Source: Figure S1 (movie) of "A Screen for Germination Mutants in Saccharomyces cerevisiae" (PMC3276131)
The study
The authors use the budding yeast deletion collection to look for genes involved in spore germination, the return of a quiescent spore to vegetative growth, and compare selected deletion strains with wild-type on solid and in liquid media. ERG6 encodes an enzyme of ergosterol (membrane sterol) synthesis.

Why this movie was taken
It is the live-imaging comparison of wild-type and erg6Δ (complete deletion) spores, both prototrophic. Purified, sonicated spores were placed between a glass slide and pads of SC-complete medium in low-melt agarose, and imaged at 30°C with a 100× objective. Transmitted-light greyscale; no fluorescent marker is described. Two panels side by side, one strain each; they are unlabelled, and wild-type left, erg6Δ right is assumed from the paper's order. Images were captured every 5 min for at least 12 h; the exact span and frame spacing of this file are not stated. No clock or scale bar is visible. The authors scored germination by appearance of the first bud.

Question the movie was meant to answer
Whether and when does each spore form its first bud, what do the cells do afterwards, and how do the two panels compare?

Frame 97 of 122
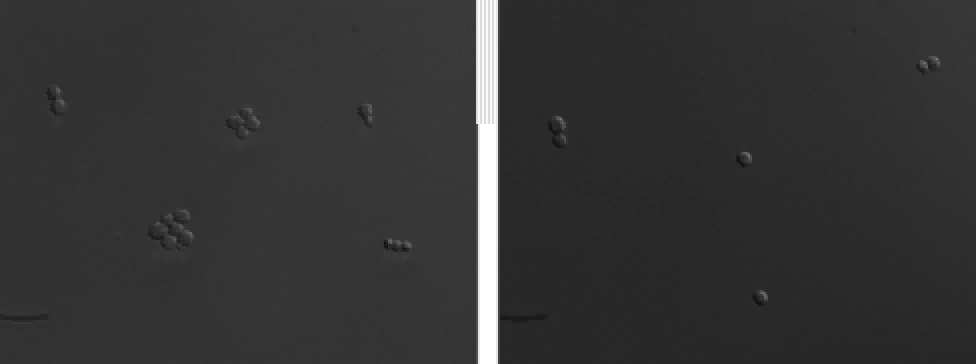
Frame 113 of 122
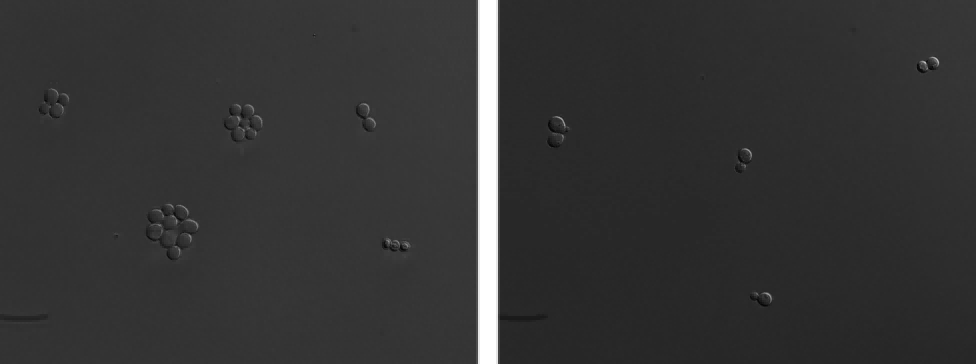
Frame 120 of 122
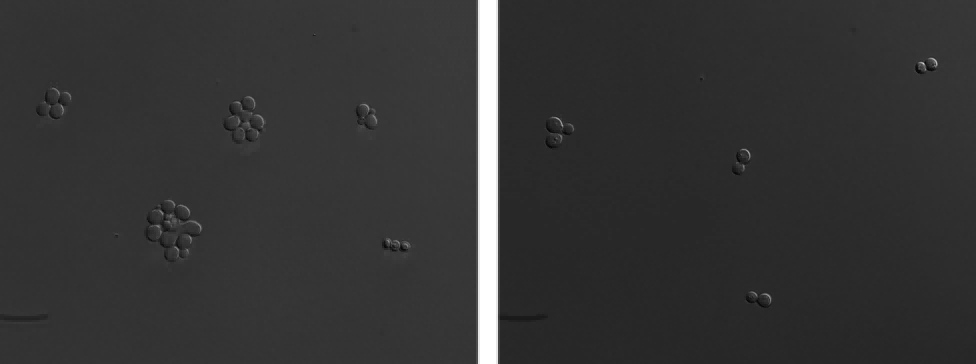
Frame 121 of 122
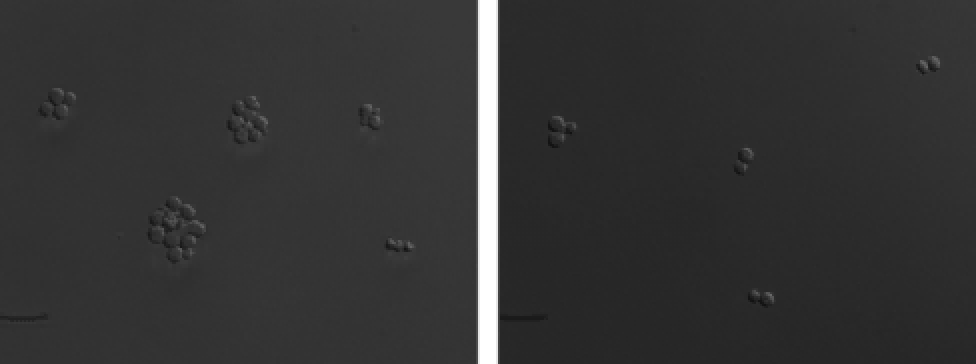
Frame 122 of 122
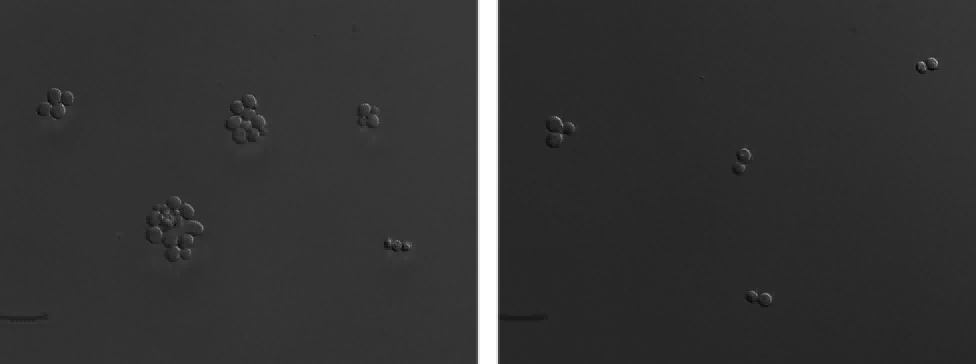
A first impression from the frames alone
Probable mating between germinated descendants of two touching spores. Seen: between about frames 111 and 118 two neighbouring cells become one dumbbell with a broad, smooth neck. It persists to the last frame, while other cell borders in the colony stay distinct. Budding gives a narrow neck and two rounded bodies, so this shape fits a zygote better. Inference: the two founders had opposite mating types, perhaps sister spores still held together after sonication. Mating appears only after several buds had formed, so the partners did not mate at the first opportunity. If so, this colony is no longer purely haploid and should not be used to compare haploid growth. A mating-type switch within one lineage is another route if the strain is HO; the background does not say.

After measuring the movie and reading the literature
Two cells fuse in a young yeast colony
In the one wild-type colony that grew from two touching spores, two neighbouring cells join into a single dumbbell-shaped cell, most likely by mating, several hours after the first bud had appeared.

This rests on one event in one movie. The tests that would prove mating (mating type, ploidy, cytoplasmic mixing, a z-stack) cannot be run, and no bud grows from the fused cell before the movie ends.

What is seen. The lower-left colony began as two touching wild-type spores; the supplement confirms the left panel is wild-type and images are five minutes apart. New buds appear at about frames 46-48, 74-76 and 84-85, so the founders budded instead of fusing with each other. By frame 111 about nine cells are present. Two of them, C and D, are plainly separate at frames 105-110. C becomes pointed towards D. Their border fades over frames 111-114, and by 116 one smooth outline encloses both, lasting to the end.

What is measured. The brightness step across the C-D border falls from 31-39 to 11-18 from frame 111 onward. Three pairs lying along the same optical shear direction stay at 26 or more. Against this, the touching pair C-F reads 8-20 throughout and C-A falls to 8-11 at two frames, and an earlier measure did not discriminate. Low contrast alone is therefore not proof; the change over time and the continuous outline carry the claim.

What is inferred. Mating fits best, at about 85%. The strains are kept as stable MATa and MATalpha haploids, which argues against switching, and 0 of 3 single-spore wild-type colonies fuse, a small sample. Partners descending from opposite founders is likely but unproven, because the crowded centre hides the mothers. Sister-spore origin is untested: tetrads were enzymatically dissociated and sonicated.

At frames 117-118 a third cell beside the neck collapses. This follows the join, so it is unlikely to have caused it. A failed second fusion is only a guess.

The paper does not report this. Figure 7, the only figure of this imaging, is too coarse; Figures 5 and 6 concern plates and liquid growth. First-bud times in this colony precede the event, so the germination timing is untouched. Only later growth of this one colony would mix haploid and diploid cells, if the reading is right.

The biology is ordinary. Germinated spores bud or mate with neighbours, and in some strains they bud instead of mating at once (citing a 2018 paper that I could not open). What is left as new is a frame-by-frame example, useful mainly as a quality note.

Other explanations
1) Overlap at different heights, or a wall hidden by optics, about 8%: C-F and C-A show that some contacts give little contrast here; against it, the C-D border was plain up to frame 110 and one smooth outline then remains. 2) A large bud with an unusual neck, about 2%: C and D were separate full-size cells with a border beforehand. 3) Mating within one lineage after mating-type switching, about 8% (included in the 85% for mating): stable haploids argue against it, 0 of 3 single-spore colonies fuse, small sample. 4) Damage linked to the collapse of G, about 3%: G collapses at 117-118, after the join, so it is unlikely to be the cause. Whether G's collapse is a failed second fusion or an unrelated death is untested.

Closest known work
Nearest opened: PMC8394074: germinated spores often mate with a neighbour, while in some S. cerevisiae strains spores 'forego sex and bud instead'. Same: budding despite a possible partner in contact. Left as new: only the frame-by-frame record of one later fusion in an S288C-derived strain. PMC2864747 (opened): free spores bud or mate with neighbours; differs, wild-isolate asci scored by colony genotype. PMC2249576 (opened): mating choice of touching germinating spores, stating that most natural mating probably occurs without haploid division; differs, that is immediate mating. PMC12157416 (opened): mating soon after germination used as a tool. PMC8703914 (opened): zygote death in wall-sensor mutants; differs, here a neighbour collapses. Not openable: PMC6340204, McClure et al. 2018, 'Mating in wild yeast: delayed interest in sex after spore germination'; known only from title and citations, probably the closest of all.

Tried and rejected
A border-depth measure in mixed directions did not discriminate. A step measure with direction-matched pairs did, but a fuller run with jitter and seven more pairs showed that C-F, and C-A at two frames, read as low as the fused pair, so I no longer treat the number as proof. The pear-shaped upper-right wild-type doublet looked like a possible mother-daughter zygote; frame by frame it is an ordinary pinched bud with new buds beside the neck, as haploid axial budding predicts. Lineage was traced but mothers of C and D could not be proven. The erg6 panel showed no fusion in the crops inspected, but it has too few, too late cells, and its crops cut off some of them, so it is not a test.

